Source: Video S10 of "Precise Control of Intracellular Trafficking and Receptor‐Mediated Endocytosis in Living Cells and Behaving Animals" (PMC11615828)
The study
The authors develop a method, based on inducible dimerization, for tethering chosen vesicles to cytoskeletal tracks in living cells, and examine how vesicle movement depends on those tracks.

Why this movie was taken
It examines vesicle movement when microtubules are taken apart by a drug; no tethering is described here. COS7 cells express one of two green (mNeon) vesicle markers: LAMP1-mNeon-FKBP, labelling lysosomes (top row), or TGN38-mNeon-FKBP, labelling post-Golgi vesicles (bottom row). Left column: 0.1% DMSO, the solvent control. Right column: 3.3 µM nocodazole (Noc), used to disassemble microtubules. Microtubules themselves are not shown. The four panels are different cells. Live fluorescence images were taken every 2.5 s; the printed clock runs from 0.0 to 120.0 s. The legend does not say how long the drug had been present before the first frame. Scale bars 10 µm.

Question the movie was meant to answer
How does the movement of LAMP1- and TGN38-labelled vesicles compare between control and nocodazole-treated cells?

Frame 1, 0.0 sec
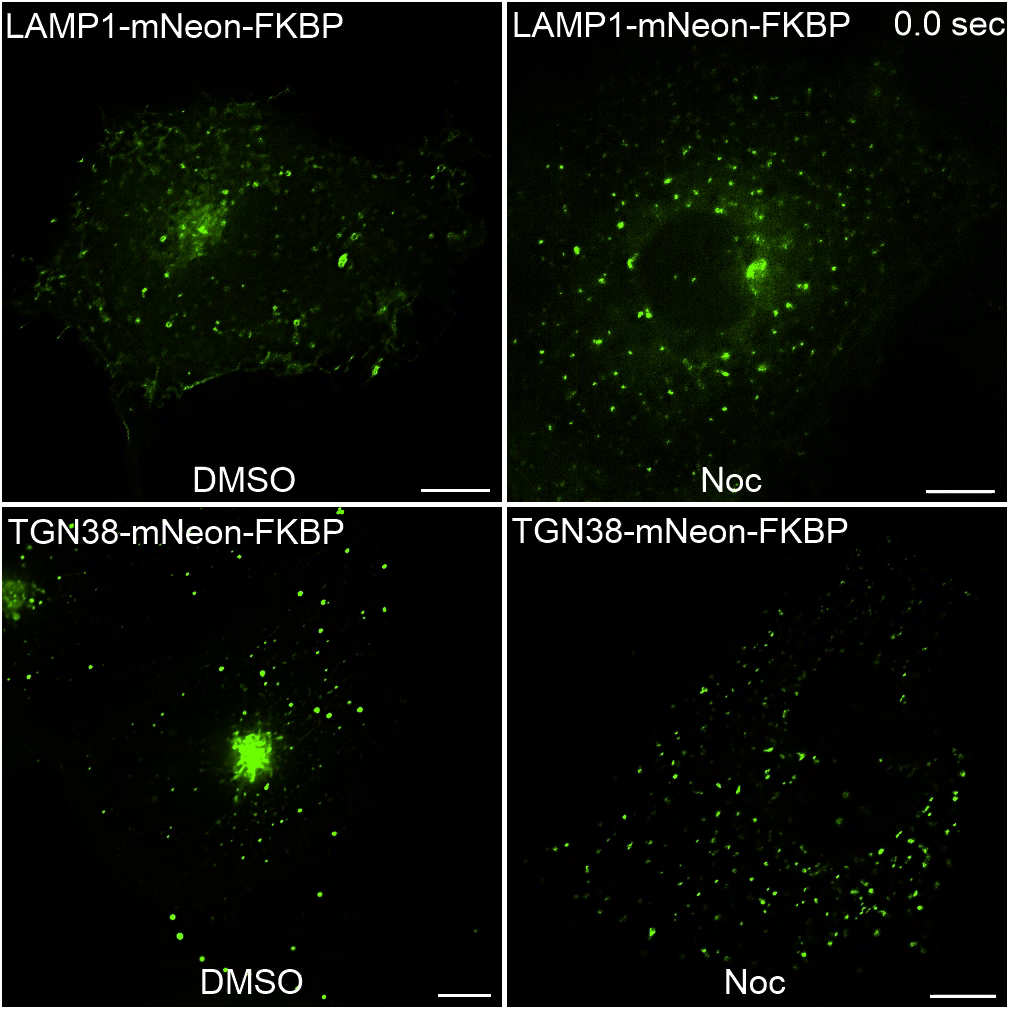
These COS7 cells move their membrane carriers along microtubules: kinesins generally pull them toward the periphery, while dynein brings them back toward the centrosome, where it also gathers the Golgi ribbon beside the nucleus. LAMP1 sits in the limiting membrane of lysosomes and late endosomes. TGN38 cycles between the trans-Golgi network and the plasma membrane, so it marks both the TGN and the carriers travelling to and from it. Nocodazole binds tubulin and stops it polymerising, and the experiment asks how much vesicle movement survives without these tracks.

In the control cells, the TGN is one compact juxtanuclear mass with small carriers scattered around it. LAMP1 outlines the rims of larger lysosomes as rings, with a hazier juxtanuclear concentration and some signal along the cell edge, probably LAMP1 that has reached the plasma membrane. In nocodazole, the TGN38 cell has no central mass, only many separate spots through the cytoplasm. That fits the Golgi dispersal known from microtubule loss, so the drug has probably already acted, and many of these spots may be TGN fragments rather than post-Golgi vesicles. LAMP1 organelles are spread around the nucleus, yet one bright juxtanuclear cluster remains. Position alone cannot reveal motility; the coming frames must.

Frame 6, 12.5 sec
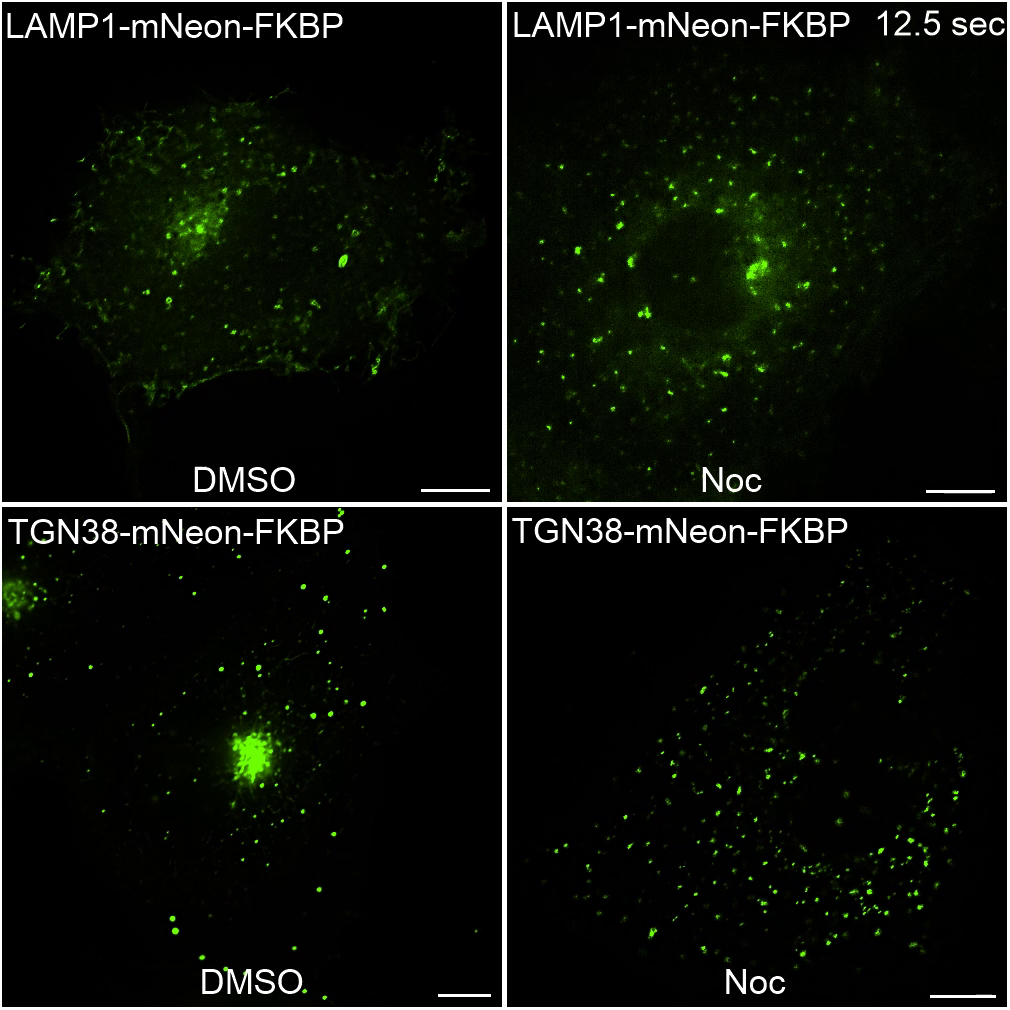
The control cells are moving part of their vesicle population, while the nocodazole-treated cells hold almost all of theirs in place. In DMSO, many small LAMP1 organelles change arrangement across the cytoplasm and within the juxtanuclear cluster, and faint TGN38 carriers are redistributed around an unmoving TGN. Displacements like these within seconds suggest motor-driven runs, though carriers this small and numerous are hard to trace individually at 2.5 s sampling.

Movement is selective even with microtubules available. The largest LAMP1 structure stays put and many bright TGN38 spots shift by only about a micron or less, probably because they are paused, anchored or attached to opposing motors.

In nocodazole, the perinuclear LAMP1 organelles and the scattered TGN38 spots keep nearly the same pattern, with only small displacements. Thermal motion in crowded cytoplasm, or local actin activity, could explain that residual jitter. This supports loss of long-range transport, but 12.5 s is too short to exclude rare runs.

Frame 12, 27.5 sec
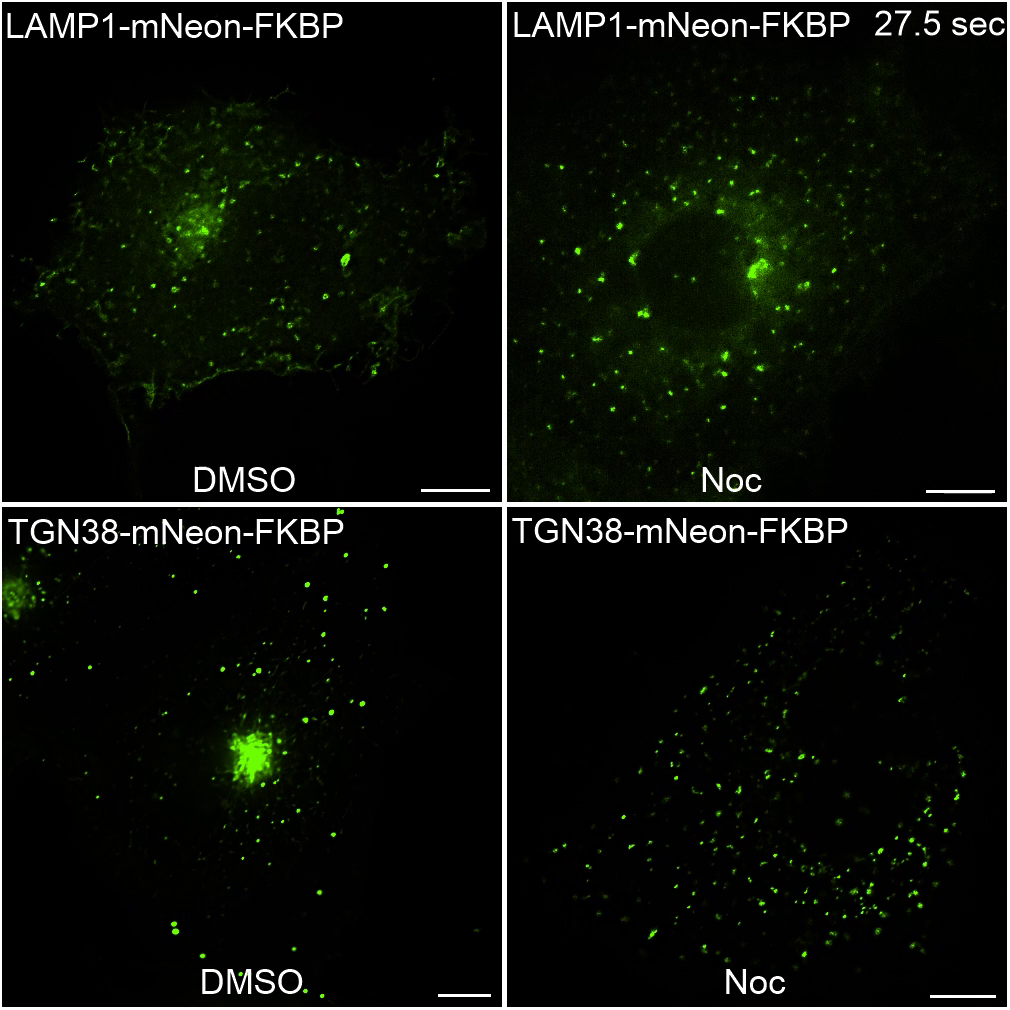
The control cells keep carrying a mobile fraction of both vesicle types, while the nocodazole-treated cells still confine theirs. Small control LAMP1 organelles go on changing neighbours, and about a quarter of those that can be followed end more than 1 µm away. The control TGN stays compact, but one of its outlying TGN38 vesicles makes a clear run: it leaves a neighbour it had been touching and travels almost 5 µm away from the TGN in about 12 s, near 0.4 µm/s. Steady travel in one direction over that distance fits a motor on a track better than diffusion, and an outward course suggests kinesin.

Most bright TGN38 spots shift by less than a micron, as expected if runs alternate with pauses. The largest LAMP1 organelle also shifts by less than a micron. Size alone need not hold it, because swelling lysosomes in other mammalian cells slowed their diffusion but not their active transport (PMC3908945); anchoring or membrane contacts are possible.

In nocodazole, nearly all LAMP1 organelles and TGN38 spots keep the same neighbours, typically moving less than 0.2 µm.

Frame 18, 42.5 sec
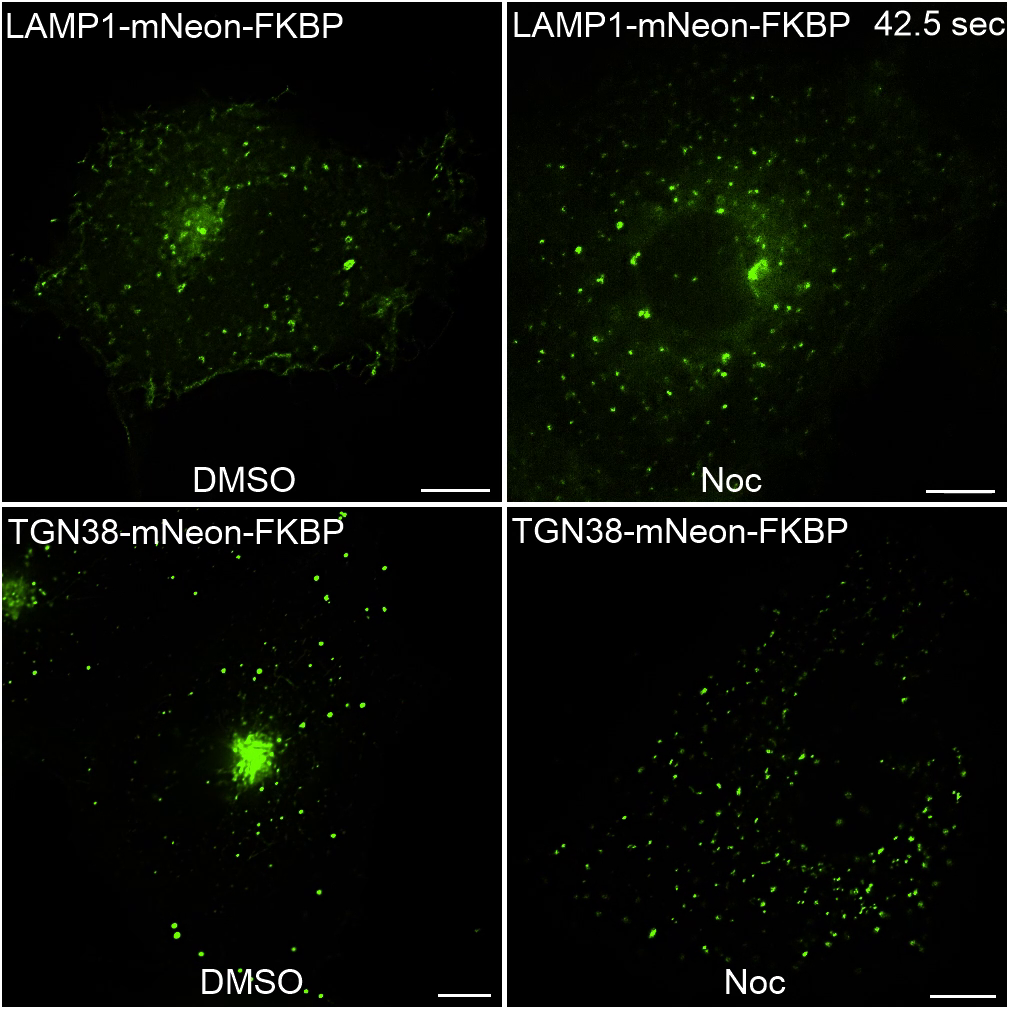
The control cells still turn over the arrangement of their small LAMP1 organelles without changing where the population sits overall. Organelles near the cell edge and inside the juxtanuclear cluster swap neighbours between exposures, yet the cluster persists. That is what balanced traffic would produce, with kinesin and dynein runs roughly cancelling, although net direction cannot be measured here.

The largest LAMP1 organelle creeps by about a micron and tilts further over by 40 s, keeping its elongated outline. A smaller ring-shaped organelle lies a few micrometres away, with no sign of contact or fusion.

The control TGN holds position, but some bright TGN38 spots around it move, and in both directions: one travels about 2 µm farther from the TGN while two others come 1 to 2 µm closer. Opposite courses in one cell rule out drift and fit separate engagement of kinesin and dynein. In nocodazole, LAMP1 organelles, including the juxtanuclear cluster, and TGN38 spots retain their pattern. Confinement therefore now extends across 42.5 s, making frequent long runs unlikely, though faint or brief ones could be missed.

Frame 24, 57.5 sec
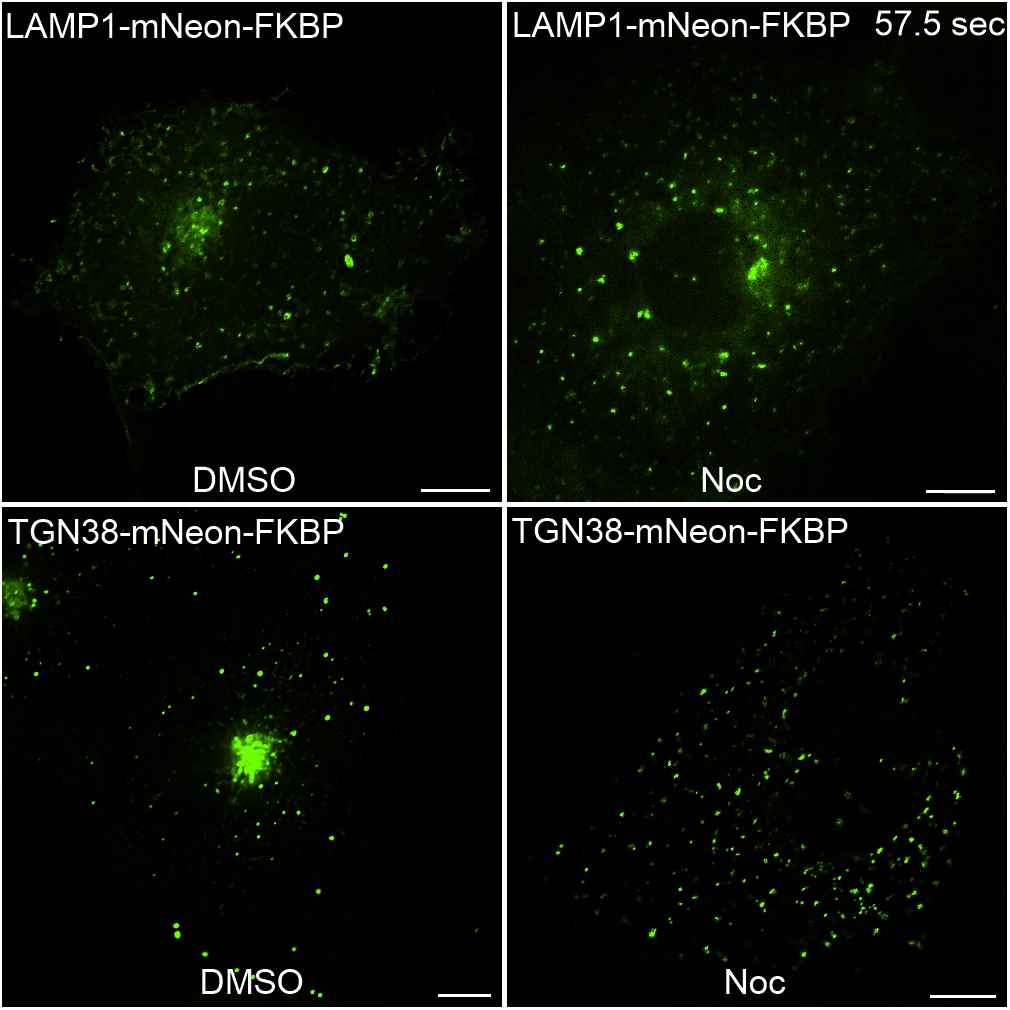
The same contrast persists close to a minute: control vesicles keep changing places, while nocodazole-treated organelles stay confined. In other mammalian cells, lysosomes in directed motion travel at a median of roughly 0.6 µm/s, with a wide spread (PMC3908945), so one exposure interval allows a displacement of 1.5 µm or more. Where organelles are densely packed, that is enough to lose track of which is which, as happens in the control juxtanuclear cluster. Isolated bright TGN38 spots are easier to follow, and two of them each move about 2.3 µm over these 15 s, both ending nearer the TGN. That inward course suggests dynein, since the TGN normally gathers around the centrosome, while most other bright spots shift by less.

The largest control lysosome swings its long axis from a tilt on one side, through upright, to a tilt on the other, about 70° in all, without travelling. The outline stays much the same, which favours rotation over fusion or a lasting change in shape.

Most nocodazole-treated LAMP1 and TGN38 spots remain beside the same neighbours, and the juxtanuclear LAMP1 cluster neither dims nor disperses.

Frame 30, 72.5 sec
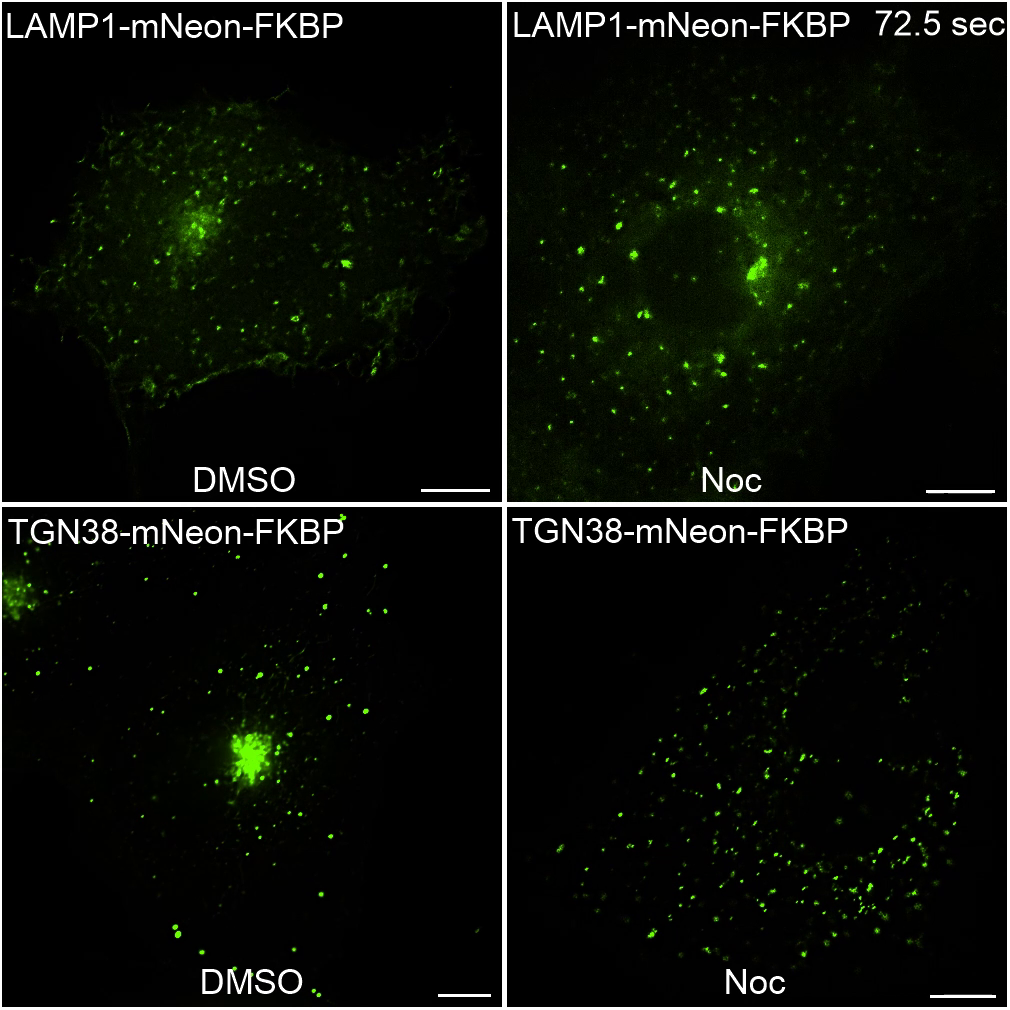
The control cell turns its largest LAMP1 organelle while moving it less than a micron: the long axis carries on in the same direction as before, through about 40 to 45° more in the first 10 s, and then the outline looks more compact. A sequence of intermediate tilts makes rotation the likely cause of its earlier changes, although a focus shift may add to the compact look. Unequal pulls from several motors, or pushes from neighbouring organelles, could turn a large lysosome without carrying it far.

Smaller control LAMP1 organelles keep changing neighbours, and one below the large organelle shows a clear ring, as expected when its limiting membrane is seen in cross-section. In the control TGN38 cell, a bright isolated spot that had been creeping inward now moves about 4.4 µm, mostly in 10 s, ending some 4 µm nearer the TGN. Even the large, bright TGN38 structures are therefore carried when they engage a track, probably by dynein here.

In nocodazole, LAMP1 organelles and TGN38 spots still keep their positions relative to one another. Confinement beyond 70 s means the residual jitter is not adding up to obvious net transport.

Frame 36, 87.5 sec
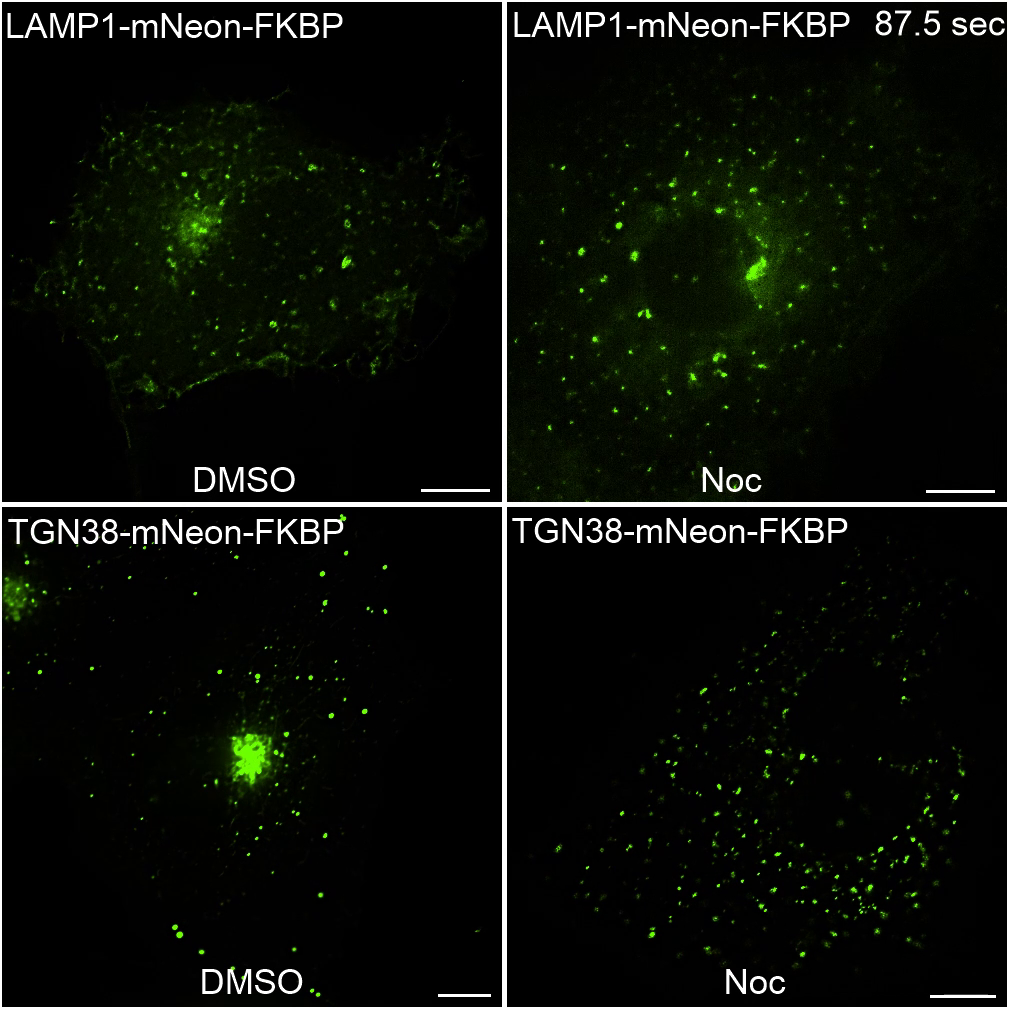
A ring-shaped lysosome in the control cell makes the clearest lysosome run so far: the LAMP1 ring noted below the largest organelle travels nearly 4 µm in 5 s, then holds almost still for the next 10 s. About 0.8 µm/s is within the range measured for directed lysosome movement in other mammalian cells (PMC3908945), and a run followed by a pause fits intermittent motor engagement better than diffusion. The run ends slightly nearer the juxtanuclear cluster, but without visible tracks it cannot be assigned to dynein or kinesin.

TGN38 transport shows the same stop-and-go pattern. The bright spot that moved inward in the previous interval now pauses for about 12 s, then jumps roughly 2 µm in one exposure interval. The control TGN itself stays fixed.

The largest lysosome becomes elongated again as its axis keeps turning in the same direction, and shows a darker interior, without moving far.

In nocodazole, one LAMP1 body beside the nucleus slides about 1.5 µm, but no LAMP1 organelle or TGN38 spot makes a comparable run, so the motility contrast now holds for both markers.

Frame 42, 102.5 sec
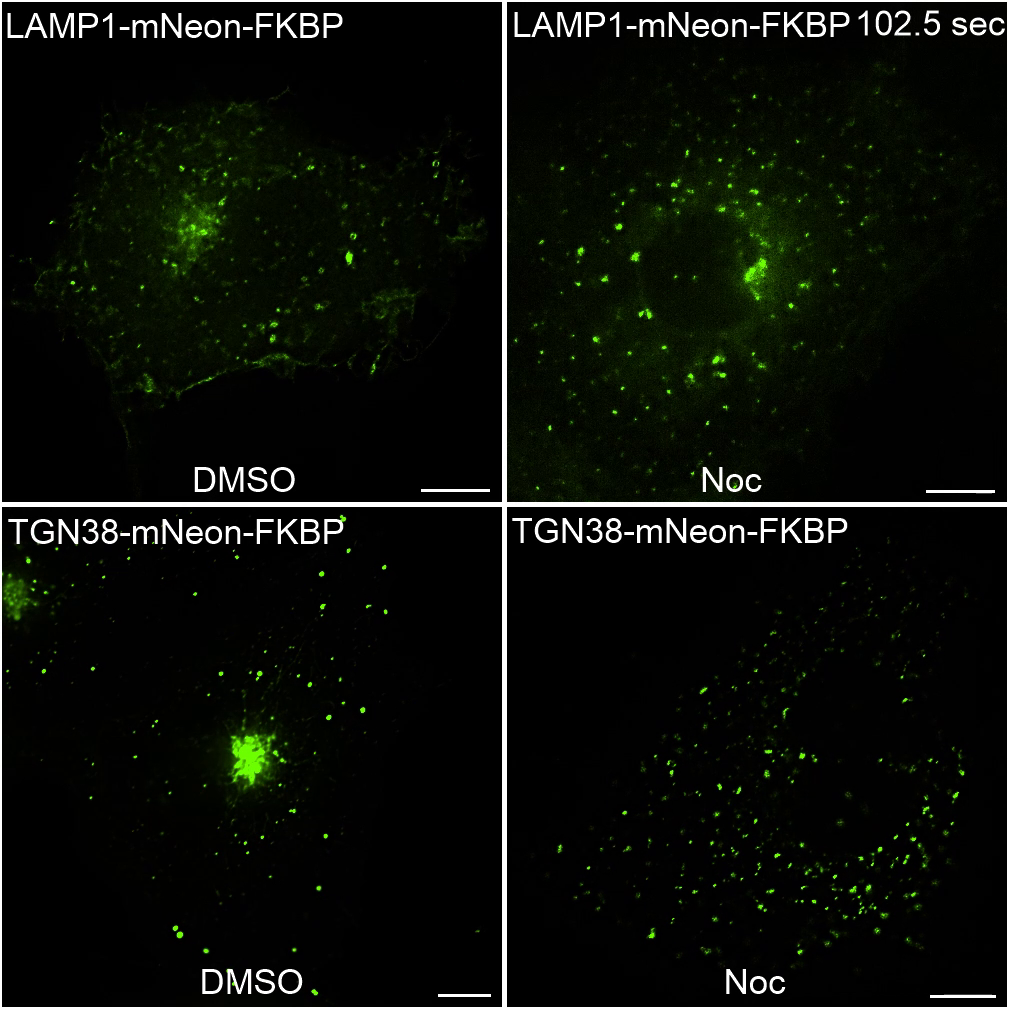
The control cell keeps moving lysosomes in short, separate steps. A ring-shaped LAMP1 organelle near the largest one approaches it by about 2 µm over the first 5 to 7 s, then stops roughly 3 µm short. The ring that made the earlier long run stays paused throughout, so neighbouring lysosomes are engaged or idle independently, as expected if each carries its own motors and anchors. From about 95 s, another compact LAMP1 organelle lies between that paused ring and the cell edge. The largest LAMP1 organelle comes upright without travelling, completing roughly a half-turn in one direction since about 50 s.

A bright control TGN38 spot, which has crept inward since the start, covers its last 3 µm and reaches the edge of the TGN by about 100 s. There it can no longer be separated, so whether it fuses or merely lies alongside is unknown.

In nocodazole, a compact LAMP1 body a few micrometres from the nucleus pushes out a thin tail tipped with a small bead around 100 s, so membranes can still be drawn out without normal microtubules. Surrounding organelles and TGN38 spots show no long runs.

